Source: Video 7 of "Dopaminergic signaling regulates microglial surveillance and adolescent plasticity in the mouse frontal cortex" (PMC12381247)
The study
The authors use two-photon imaging through a chronic cranial window in awake, head-fixed mice to ask how microglia, the brain's immune cells, behave when dopamine axons reaching frontal area M2 are activated, and what dopamine receptors do in this.

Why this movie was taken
It is the D2-type receptor agonist condition of a drug experiment that also has saline and D1 antagonist groups. An adolescent Cx3cr1-GFP; Th-Cre mouse, with ChR2-tdTomato virus injected in the VTA, received quinpirole (1 mg/kg, i.p.) about 15 min before stimulation. Blue light (473 nm) was given over the window as one train of 10 pulses (50 Hz) per minute for 10 min, with imaging between trains. Single greyscale panel, apparently the GFP (microglia) channel; axons are not shown. Each frame is a 10 µm maximum projection, 1 min apart; printed labels run from "0min Quin" to "9min Stim+Quin". Scale bar 20 µm.

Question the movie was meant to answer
With quinpirole on board, do microglial processes and the area they cover change during dopamine axon stimulation, and if so how?

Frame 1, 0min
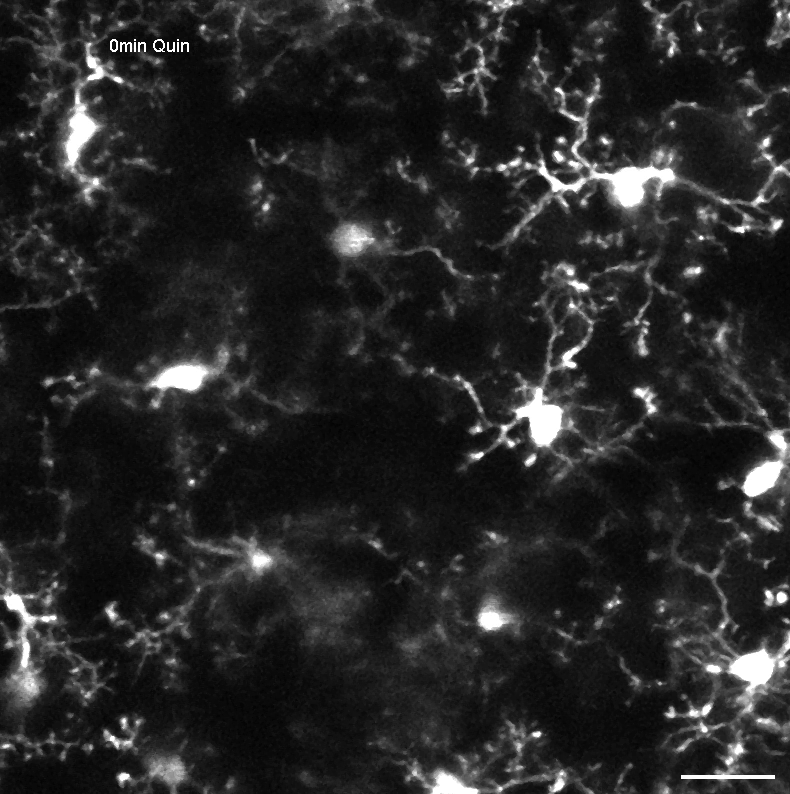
The microglia of this frontal cortex are in their surveying form. Small GFP-filled somata send out branching processes, and neighbouring cells occupy largely separate territories. In healthy cortex, such somata stay nearly still while the fine processes extend and retract over minutes, sampling synapses, axons and extracellular signals. Dopamine axons from the VTA, unseen here, run through the same tissue. They carry ChR2, so blue light should make them fire and release dopamine.

D1-type receptors generally raise cAMP and D2-type receptors lower it. In other work, Gi-coupled signalling (such as P2Y12) supports process extension, while some Gs-coupled receptors favour retraction. Quinpirole has already had about 15 min to act, possibly on microglia directly, on neurons, or on D2 autoreceptors that restrain dopamine release. The test is whether the arbors expand, retract or hold steady once the axons are driven.

At this starting point the cells remain ramified: the two in the close-up bear long primary processes, fine side branches and some swollen tips, with no collective convergence suggesting injury. Sparse areas may hold neuronal somata, vessels or processes outside the 10 µm slab. Without a pre-drug frame, any effect of quinpirole itself cannot be judged; this is the drugged baseline.

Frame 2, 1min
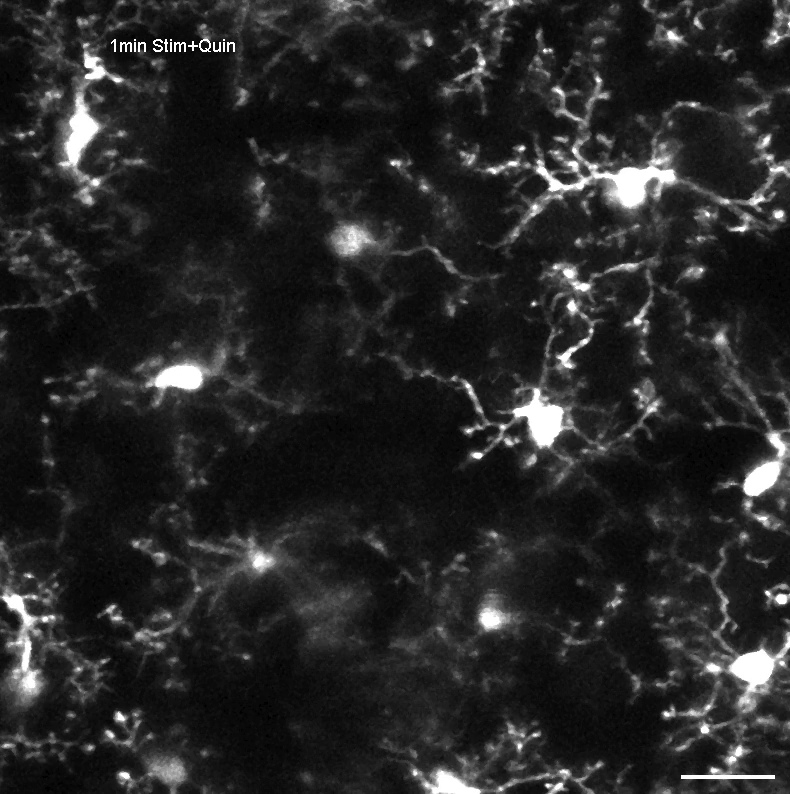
The microglia respond to the first minute of stimulation only at their branch ends, with no field-wide expansion or retraction yet. Somata and main branches hold their places, while fine tips gain, lose or reshape within the minute, a speed that fits local actin turnover rather than rebuilding of the microtubule-supported trunks.

The changes are mixed in direction. The lower close-up cell turns a compact, bright terminal clump into a looser, ring-like ending, perhaps a tip spreading around something unlabelled. Above it, a side branch between the two cells looks fuller, and a thin arching process can now be followed back to the upper cell, while other small tips fade. A slight focus shift within the 10 µm slab could account for some of these, especially the arch.

Ordinary surveillance could produce this much turnover. Any dopamine effect, on top of D2-type receptors already engaged by quinpirole, would have to show as a sustained net bias over later minutes.

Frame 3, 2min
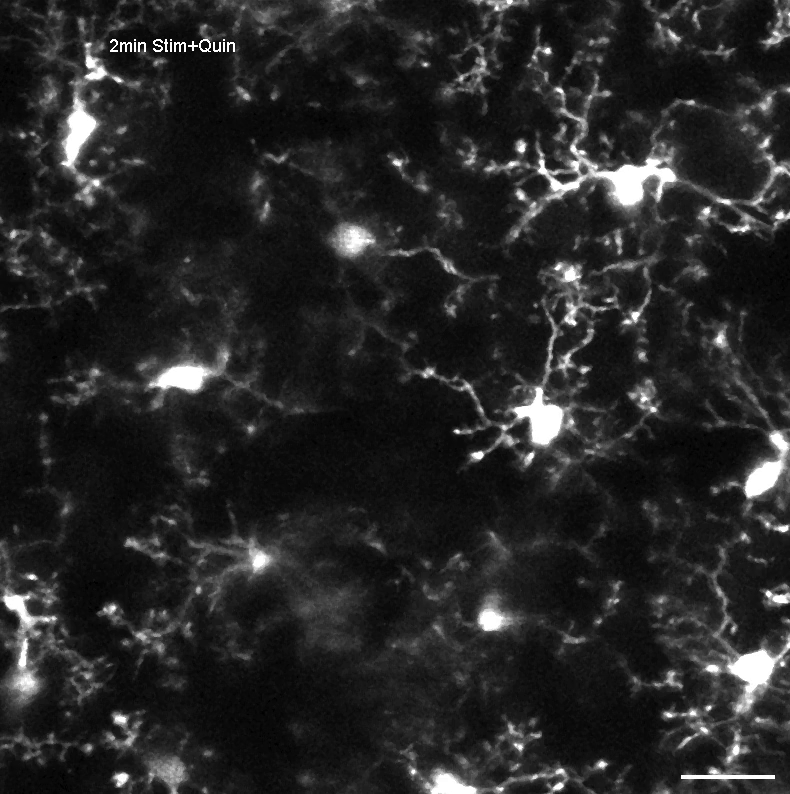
The microglia keep remodelling their terminal branches while somata and trunks stay in place, and the turnover now leans slightly toward finer branching where the two close-up arbors meet. There, a thin side branch now reaches sideways from the lower cell's tangled endings, and a blunt, bright tip has splayed into several slender fingers. Small bulbs and short fingers also show beside the upper cell's processes. Such splaying probably reflects actin-driven filopodia sprouting from a bulky ending.

Losses accompany the gains: the thin end of the upper cell's descending left process is no longer visible, and the lower cell's right-hand branch is fainter. The lower cell's ascending process looks thicker, but a small depth shift could explain that. The ring-like ending has become a lumpy tuft, which weakens my idea that it was closing around a target.

D2-type (Gi) signalling could favour this sprouting, but ordinary surveillance could produce it too. No field-wide expansion or withdrawal is evident.

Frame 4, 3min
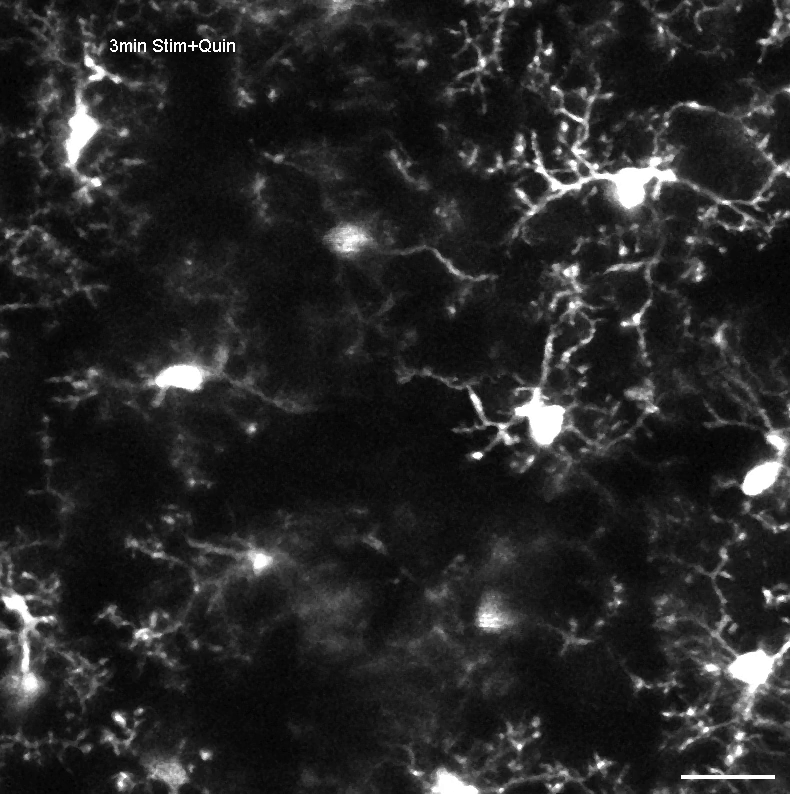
The microglia keep reworking their terminal branches without an obvious net gain or loss of territory. Near the upper cell's left process, a bulb that looked detached now sits on a short stalk. The descending branch between the two close-up cells, a chain of beads a minute ago, can be followed further down toward the lower cell's right-hand tuft. Extension or thickening of a thin branch could do this, but so could a slightly different depth.

The lower cell's sprouting has not built steadily: its tangled upper endings are rearranged, the long sideways branch is shorter or gone, and the lumpy right-hand tuft is flatter. Such brief sampling fits actin-driven surveillance. The right-hand branch is clear again, so its earlier fading was probably not retraction.

Elsewhere, one lower soma blurs and a neighbouring cell shows fewer processes, pointing to a small depth shift. Three minutes of stimulation with quinpirole therefore show turnover, but no collective withdrawal or convincing field-wide expansion.

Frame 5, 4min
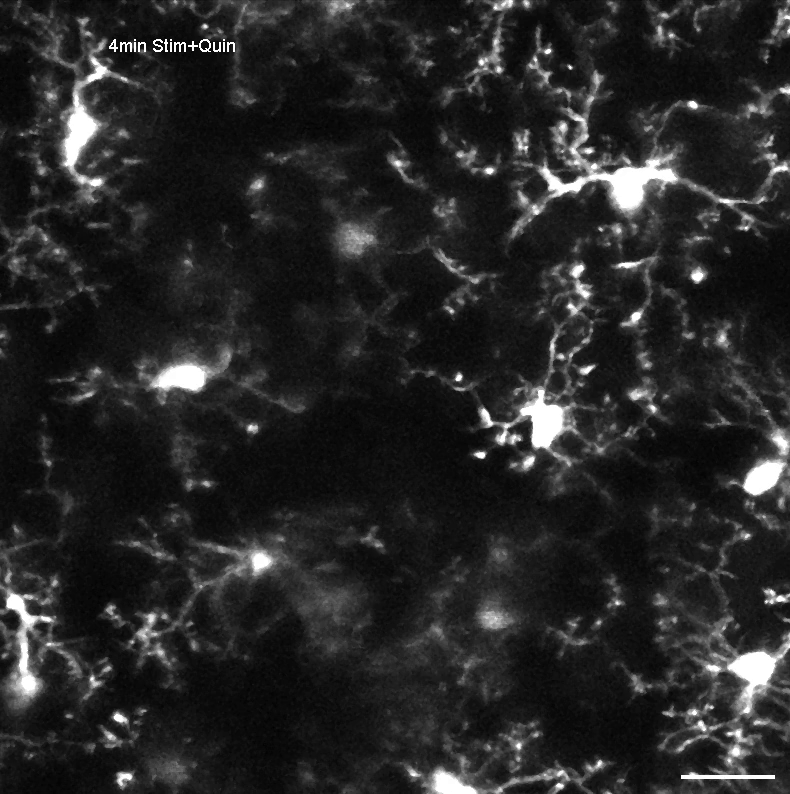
The microglia now show several losses around the two close-up cells, and the clearest is on the lower cell's long leftward branch. That branch thins to a faint thread just beyond a swollen stump about 6 µm long, while its outer part stays sharp. Bright segments on both sides make a simple depth change an unlikely cause of the pinch; cytoplasm drawing back into the base would fit better. The short leftward finger beside it has largely gone, and compact bulbs sit nearby and below the soma, some without a visible stalk. The upper cell's long finger rising from its left process is reduced to a stub with a thin sideways twig. Fingers collapsing into bulbs would fit local actin disassembly, but a stalk leaving the slab would look the same.

The depth did shift: a neighbouring soma dims and its process fades near the cell body, while the lower-left cell's branch toward its tuft becomes clearer. The descending branch between the close-up cells is beaded again, so its apparent lengthening at 3 min was probably not stable growth.

Local retraction has probably begun on the lower cell's left side, but with fine branches still present elsewhere, I see no field-wide withdrawal or expansion during stimulation with quinpirole.

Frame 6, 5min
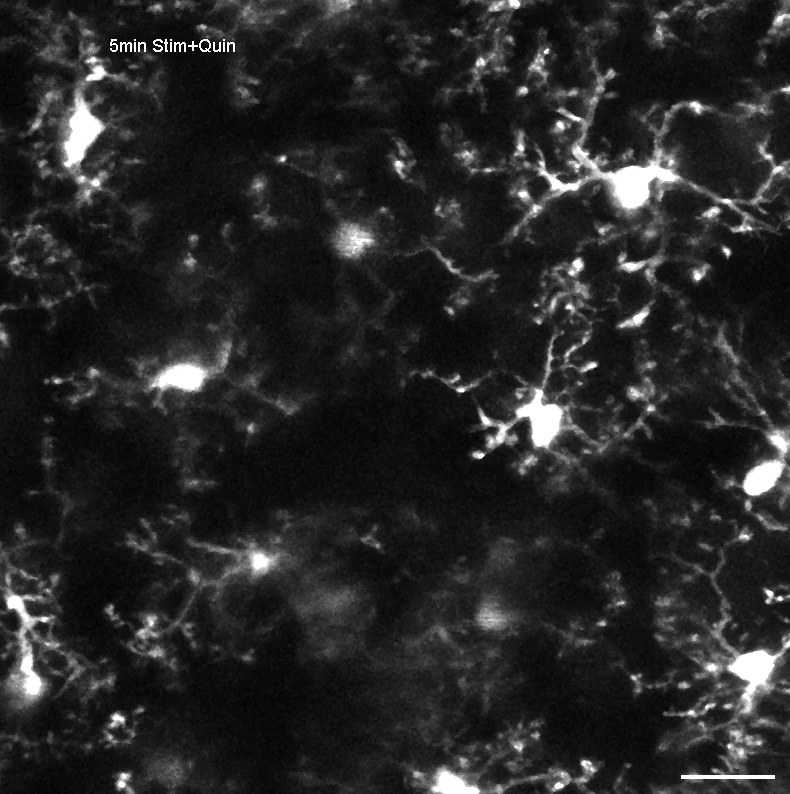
The microglia partly reverse the terminal losses of the last minute, but the lower cell's left side does not follow. Its long leftward branch remains parted from its base, with a tapered stump about 6 µm long pointing at a faint gap and a bright, kinked outer segment beyond it. Two minutes of thinning at one place makes local retraction there more likely than a passing depth change.

Elsewhere the branch ends are cycling. The upper cell's stub carries a slender finger again, and the lower cell's upper endings have opened from compact bulbs into a broader tangle of short fingers, as renewed actin-driven protrusion would produce. Between the two cells, the descending branch is interrupted and its bulb has become a broad, detached-looking blade. The bulb beside the lower cell's soma now sits on a branch, so that one was not a collapsed finger.

Depth has probably shifted again, since the dim neighbouring soma brightens and the upper-left cell loses sight of its apical branch; the upper cell's arching process, now thick and continuous to its soma, may owe something to this.

Halfway through stimulation with quinpirole, gains and losses coexist, with a localized loss on one cell and no clear net change across the field.

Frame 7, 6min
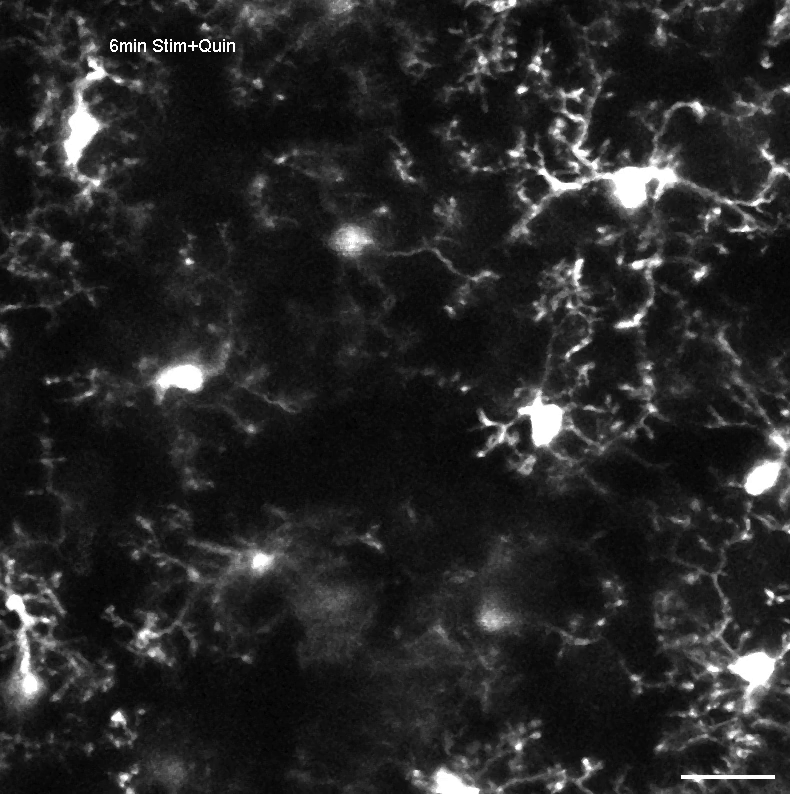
The lower close-up cell now loses more of its arbor, while other branch ends keep remodelling. Its long leftward branch, parted from its base since 4 min, is reduced beyond the gap to scattered, fading beads; the stump has shortened to about 4 µm, and the ascending process dims to a faint thread. A branch that first pinches, then beads and fades, while its soma and stump stay sharp, suggests retraction rather than a simple loss of focus.

The upper cell goes the other way in places. It carries more short, curved twigs along its ascending process and on the lower limb of its left process, and the lower cell's tangled endings include a bright, rod-like finger where a round bulb sat. Renewed actin-driven protrusion could produce this within a minute. The blade between the two cells now hangs from a continuous, hooked branch, so my reading of an interrupted branch at 5 min was probably a stalk out of view or too thin to see, not lasting loss.

A small depth change may add to some gains: a dim, out-of-plane soma nearby now shows a continuous process. Six minutes into stimulation with quinpirole, the twigs gained on one arbor do not amount to a field-wide extension, and the lower cell is shrinking on its left.

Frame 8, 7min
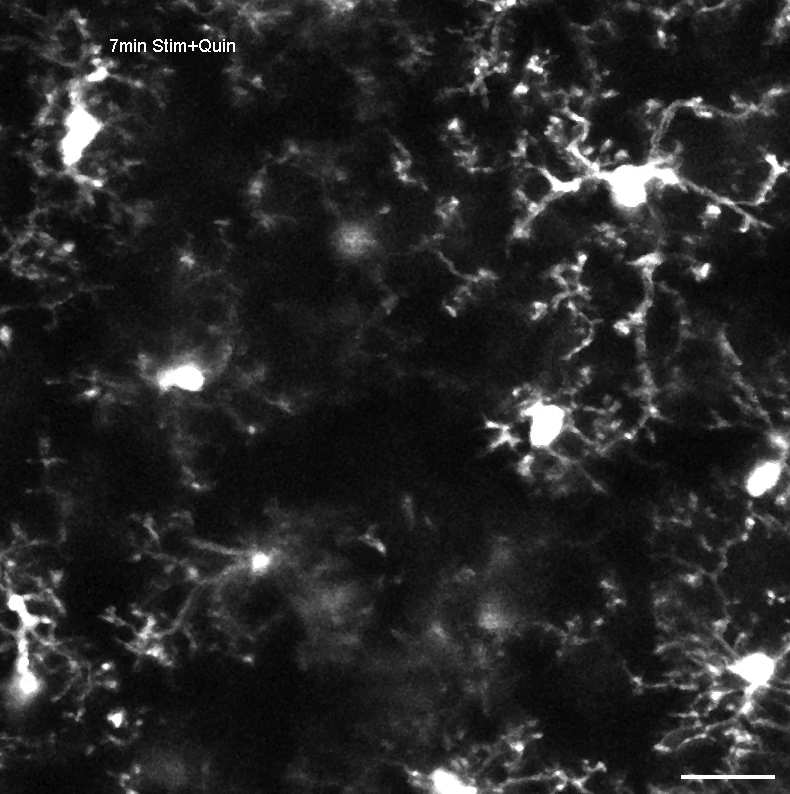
The lower close-up cell has drawn in its left side: the long leftward branch is no longer seen, and a compact, star-shaped remnant with short points remains beside the soma. Visible process area on that side is about half of what it was over the first 3 min. The remnant and soma stay bright and sharp, so retraction is the likelier cause, although the cell's ascending process has dropped from view as well and some of this could be depth. Its upper tangle also thins to a few short fingers, with a bulb-tipped one where the rod stood.

The upper cell loses sight of the long, straight part of its ascending process, leaving a curved side branch. Gains appear elsewhere: the descending branch between the two cells is now thick and continuous, its blade reduced to a knob on a short stalk, and the lower-right cell shows more radiating processes. The knob could be a finger drawn back by actin turnover.

Depth certainly shifted, because the dim soma and its process fade while the lower-left cell's branch toward its tuft clears, the same pairing as at 4 min. Yet at 4 min the outer leftward branch was still sharp.

Seven minutes into stimulation with quinpirole, one cell has clearly lost visible territory, while its neighbours show mixed turnover.

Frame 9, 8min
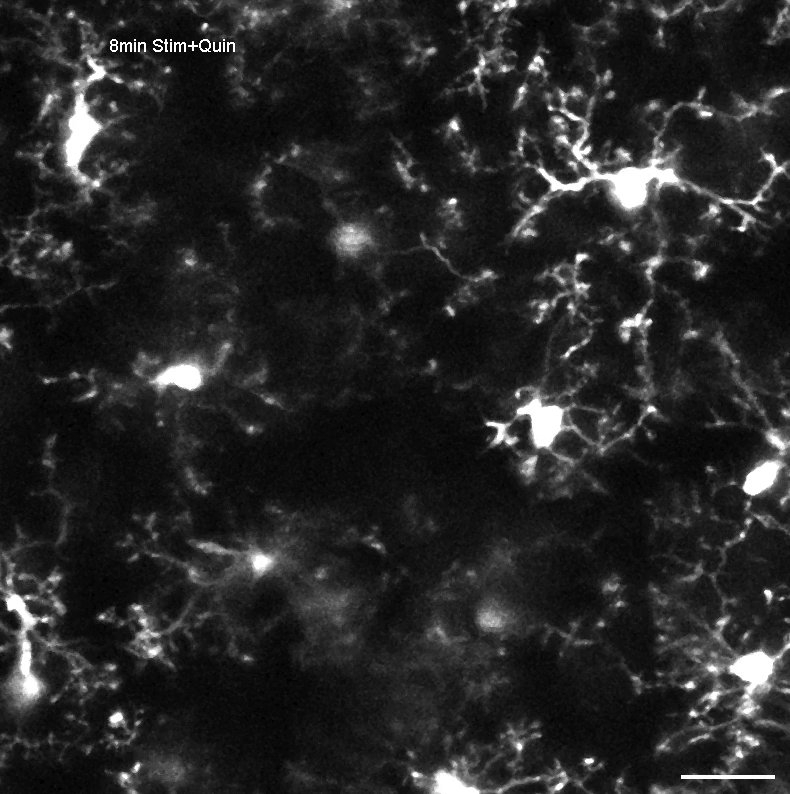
The microglia again show more connected fine branching, much of it branches coming back into view, but the lower close-up cell's leftward branch does not return with them. Its star-shaped remnant is unchanged, with only a faint streak and an isolated bulb where the branch ran. The out-of-plane somata now look about as they did at 4 min, when the outer branch was still sharp, so its absence probably reflects real retraction. The cell's ascending process is traceable again, but only as a faint thread, much dimmer than at 4 min; it may have thinned.

The upper cell's straight ascending process is visible again beside its curved side branch, so its absence at 7 min was probably not retraction. The lower cell's right-hand twigs form a clearer mesh, a finger on the upper cell's left process reaches a forked ending, and the knob on the descending branch has become a lobed cluster, changes that fit actin-driven protrusion. Against these, the lower-right cell shows fewer distinct radiating processes.

The dim soma and its process brighten while the lower-left cell's branch toward its tuft fades, again suggesting a depth shift. Eight minutes into stimulation with quinpirole, retraction on one side of one cell has lasted while other cells keep surveying; I see no sustained gain in territory.

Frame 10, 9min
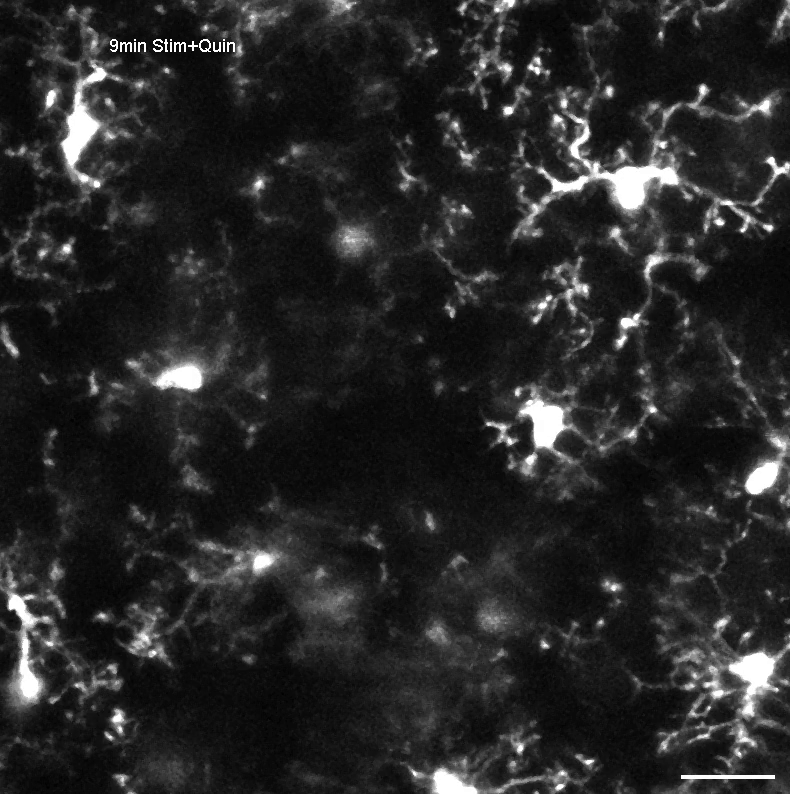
The microglia end the series still surveying, with branch tips remodelling in both directions, but the lower close-up cell keeps its contracted left side. Only the star-shaped remnant and a few isolated bulbs remain where its long branch ran. The cell also loses sight of its ascending process, and its right-hand mesh thins.

On the upper cell, the right-hand process carries more bulb-tipped twigs. On the descending branch, the lobed cluster has drawn out into a downward, bulb-ended finger, and the side arm now forms a thick, continuous hook, as local actin-driven protrusion could produce; below the cluster the branch breaks into beads. Depth again contributes: the dim soma's process fades while the lower-left cell's branch toward its tuft clears, and the lower-right cell's fuller spray may share this cause.

Across nine minutes somata stayed put, within about 0.7 µm for those in focus, and I see no sustained expansion. Instead one branch pinched at 4 min, beaded at 6 min and had gone by 7 min without regrowing, and traced process length in the field ends about 8% below the start. Drift could account for part of that fall. Quinpirole therefore did not hold every arbor steady. Dopamine acting through Gs-coupled D1-type receptors could favour such retraction, but ordinary surveillance could also withdraw a single branch, and this movie cannot separate them.

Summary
Cortical microglia survey from nearly fixed somata by extending and withdrawing fine, probably actin-driven, branch tips; in other work, blocking the actin-branching Arp2/3 complex impairs surveillance (PMC12993954). VTA axons, unseen here, should release dopamine when light drives them. D2-type (Gi) signalling lowers cAMP, and quinpirole may act on microglia, neurons or dopamine-axon autoreceptors.

At 0 min the cells were ramified. From 1 to 3 min, tips formed fingers, tufts and bulbs and lost others without net change. At 4 min the lower close-up cell's long leftward branch pinched near its base; it beaded at 6 min, was gone by 7 min and did not return, leaving a star-shaped stump. Its ascending process dimmed from 6 min. Meanwhile the upper cell's arching process and the branch descending toward the lower cell became more prominent.

Somata of in-focus cells moved less than 1 µm. Two out-of-plane somata dim and the lower-left one sharpens, so the slab drifted in depth, with swings at 4, 7 and 9 min. Many brief losses and reappearances may come from this. The leftward branch probably does not: it was sharp at 4 min and absent at 8 min, when the out-of-plane somata looked similar.

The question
With quinpirole on board, the microglia kept remodelling and did not expand. One cell retracted its left side, where visible process area fell by about half. Traced process length across the field ended about 8% lower, against changes of about −4 to +2% in single movies of the saline, D1-antagonist, stimulated and unstimulated conditions. That is a modest lean toward loss, but drift could produce part of it, and the same measure shows little fall in the saline movie, where retraction is reported. Frame brightness appears equalised over time, so bright area cannot show net change.

The authors' legend for this movie describes reduced surveillance under quinpirole, while a D1 antagonist is said to inhibit retraction. The retraction seen here is compatible with that, and gives no sign that quinpirole blocked it. One field without its own unstimulated period cannot show that dopamine caused it.

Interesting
1. The lower cell withdrew a branch more than 20 µm long within about 3 min, by pinching near the base and then beading, while its right-hand branch stayed. Branches of one cell may be regulated separately. Retraction is fairly likely, its trigger unknown. Depth-registered volumes with microglial cAMP imaging and a D1 antagonist would test it.

2. The upper cell's arching process is faint at 0 min, traceable to its soma from 1 min and thicker with bulbs at 5–9 min, bordering a dark region about 20 µm across. So neighbouring cells did not change together. It may be contacting a neuronal soma or vessel. The thickening is moderately certain, since drift may add to it; the target is a guess. Neuronal and vessel labels with full z-stacks would test it.

3. The ending on the descending branch passes from blade (5 min) to knob (7 min) to bulb-ended finger (9 min). It may be a site of repeated probing, perhaps of a synapse or axon. The shape change is fairly clear, its function unknown. Faster imaging with labelled boutons and an actin reporter, with and without stimulation, would test it.

